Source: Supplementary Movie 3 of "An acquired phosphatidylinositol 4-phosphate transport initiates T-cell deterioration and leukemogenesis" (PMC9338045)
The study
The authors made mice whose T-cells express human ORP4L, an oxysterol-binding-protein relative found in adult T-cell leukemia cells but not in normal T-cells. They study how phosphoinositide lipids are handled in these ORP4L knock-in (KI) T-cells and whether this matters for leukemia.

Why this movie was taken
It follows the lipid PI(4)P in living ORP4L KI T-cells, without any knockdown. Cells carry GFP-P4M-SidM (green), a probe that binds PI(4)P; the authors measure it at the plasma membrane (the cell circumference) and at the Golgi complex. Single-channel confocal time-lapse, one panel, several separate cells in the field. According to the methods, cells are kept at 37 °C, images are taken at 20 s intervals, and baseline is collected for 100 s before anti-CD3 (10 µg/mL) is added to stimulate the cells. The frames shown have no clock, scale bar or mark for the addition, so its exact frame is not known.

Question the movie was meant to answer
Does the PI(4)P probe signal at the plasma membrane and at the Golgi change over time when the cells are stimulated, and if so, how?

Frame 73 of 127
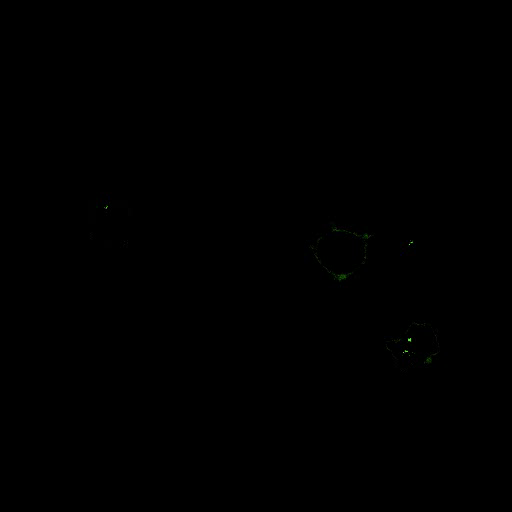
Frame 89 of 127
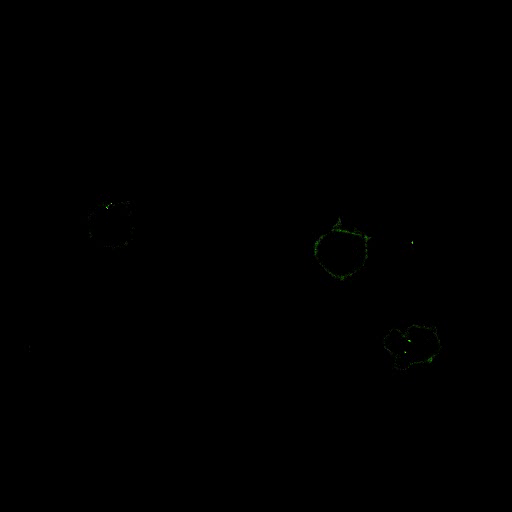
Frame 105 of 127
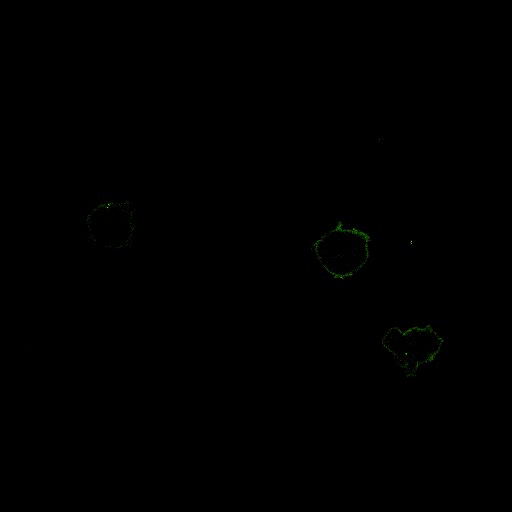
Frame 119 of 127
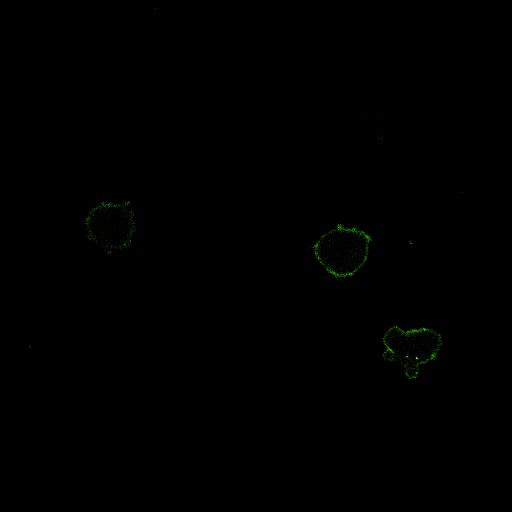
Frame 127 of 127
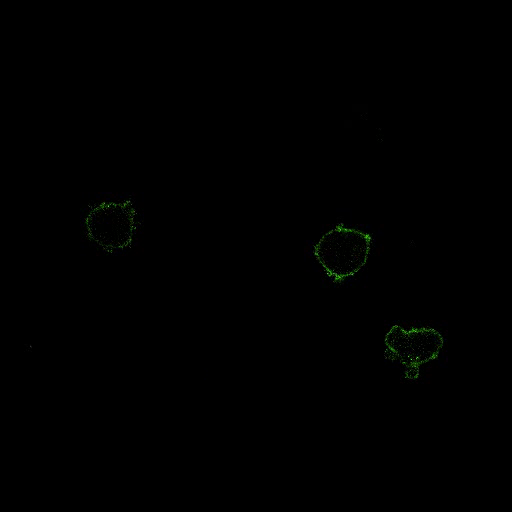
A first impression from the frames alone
Surface PI(4)P signal recovers while the Golgi-like pool stays empty. Seen: GFP-P4M-SidM rims fall to a few percent of their start, then rise from about frame 80 to the end, still without a plateau. Over the same period the Golgi-like clusters dwindle to flickering specks and do not re-form. Known from other work: the two pools have different PI4Ks, so they can be regulated separately. Inference: surface supply comes to exceed use while Golgi supply stays low, or PI(4)P or probe moves lastingly to the surface. Transfer from the Golgi is a poor source for the latest rise, because the clusters are already almost empty by then. A focal shift toward cell equators could mimic part of this.

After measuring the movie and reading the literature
Surface signal returns, Golgi does not: already published
In three of three brightly labelled T-cells in this movie, the glow marking a signalling lipid fades from the cell surface and partly returns while the Golgi spots stay dark; the authors already plot this, and changes in the recording itself mean the movie cannot show where the returning signal comes from.

What caused the return of signal cannot be tested in this file: there is no z-stack, membrane marker, vehicle control or acquisition log. What can be tested is the pattern, and it is there. In 3 of 3 bright cells the PI(4)P probe nearly leaves the rim, falling to 4-6% of start, and climbs back to 27-40%. Golgi-like clusters fade to specks by about frame 95 and do not visibly re-form. Between 79 and 94% of the late rise comes after that, so the first reader is right that visible Golgi stock is a poor immediate source in this plane.

In movie 2 rims recover in 3 of 3 control and 4 of 4 PI4KIIIα-knockdown cells. Golgi stays low in 2 of 3 control cells, but patches re-rise in the third and in 3 of 3 measured knockdown cells. The split between the pools is therefore not universal.

It is also not new. The source paper describes surface PI(4)P recovering with a steady Golgi decrease and plots it in Fig. 3c and Fig. 1f, explaining it by OSBP/ORP4L transfer, backed by knockdowns and by OSBP relocation in fixed cells.

The movie calls for caution in reading those curves. Decline starts in the first frame at one rate in 3 of 3 cells, although the plotted mean holds near 1 until anti-CD3. Interior haze falls and returns with the rim, whereas released probe should brighten the cytosol. By the end, pixel noise at matched brightness is about twice its early value in 3 of 3 cells, and halving late frames restores the early value. This suggests that gain, averaging, scaling or encoding changed. Evidence against that is real: noise is already high in mid-movie in some cell boxes, brighter pixels change less, single-pixel events outside cells get rarer and dimmer, cells lacking PIP5KB do not recover, and a factor of two is smaller than the rise. One of two cell-free spots fades like the cells only at first; the other fades differently and stays dark. Focus looks stable in the one cell that could be followed and is untested in the others.

I confirm the observation and leave its cause open. Surface resynthesis, low-pool Golgi flux, out-of-plane Golgi and OCRL-made PI(4)P (OCRL reaches the surface in stimulated leukemic T-cells) all remain. As new biology the lead is weak; as a warning about these F/F0 traces it is useful.

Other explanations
(1) Authors' mechanism, OSBP/ORP4L moving Golgi PI(4)P to the surface (about 20%). For: in the paper, OSBP knockdown and OSW-1 stop recovery (Fig. 3d, i); fixed cells with Golgi and surface markers show OSBP moving to the surface (Fig. 2d). Against, from this movie: 79-94% of the rise comes after in-plane clusters are nearly gone, 3 of 3 cells. Flux through a nearly empty pool is not excluded.
(2) Surface resynthesis or separate control of the two pools, the first reader's inference (about 15%). For: timing. Against: PI4KIIIα knockdown does not stop recovery (Fig. 1f; 4 of 4 cells in movie 2). Residual enzyme or another route is not excluded. Kinase inhibition at the minimum cannot be run here.
(3) Focus drift (about 15%). For: no z-stack; new objects enter movie 2. Against: outline area 2442-2628 px and rim width index 4.0-5.1 in 1 of 1 cell that could be followed throughout, the central one. The lower cell changes shape (1517 to 2400 px) and the left mask fails, so focus is untested in 2 of 3.
(4) Bleaching alone: could give the fall, not the rise.

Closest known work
Nearest: PMC9338045 (opened, the source) reports and plots this pattern and attributes it to Golgi-to-surface transfer. Nothing of the observation is left as new; what remains is the caution (no baseline, noise change, knockdown Golgi re-rise). PMC9242647 (opened): Drosophila follicle cells, P4Mx2::GFP leaves the surface in hypoxia and returns before the puncta; same order, different trigger and organism, and there the puncta come back. PMC10279916 (opened): anti-CD3 sends OCRL from Golgi to surface in an ORP4L-dependent way in T-ALL cells; OCRL makes PI(4)P from PI(4,5)P2, a possible local source; no P4M movie was seen in the passages read. Dickson 2014 PNAS was seen only as a citation and not retrieved. PMC10176212 (listing only): PI(4)P delivery in wound repair.

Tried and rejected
Splices or repeats in the main movie: none, frame differences vary smoothly. Movie 1 and 2 duplicates were removed before noise tests. My earlier wording that noise doubles 'only during the rise' and that the cell-free dot fades 'equally fast' was too strong and is withdrawn. Black-level shift as full cause of the noise change: subtracting 5 or 10 gives 7.5 or 8.6, not 11.8. Membrane flicker: neighbour correlation does not rise. Left cell-free dot as proof of a global rise: 73 to 115 (p=0.004), too weak. Simple gain increase: contradicted by fewer, dimmer single-pixel events. Noise in movies 4 and 5 is dominated by moving spots. A gross interior-to-rim shift: the central ratio is 0.061 at the end against 0.041-0.048 on the descent, and the left cell shows no difference.

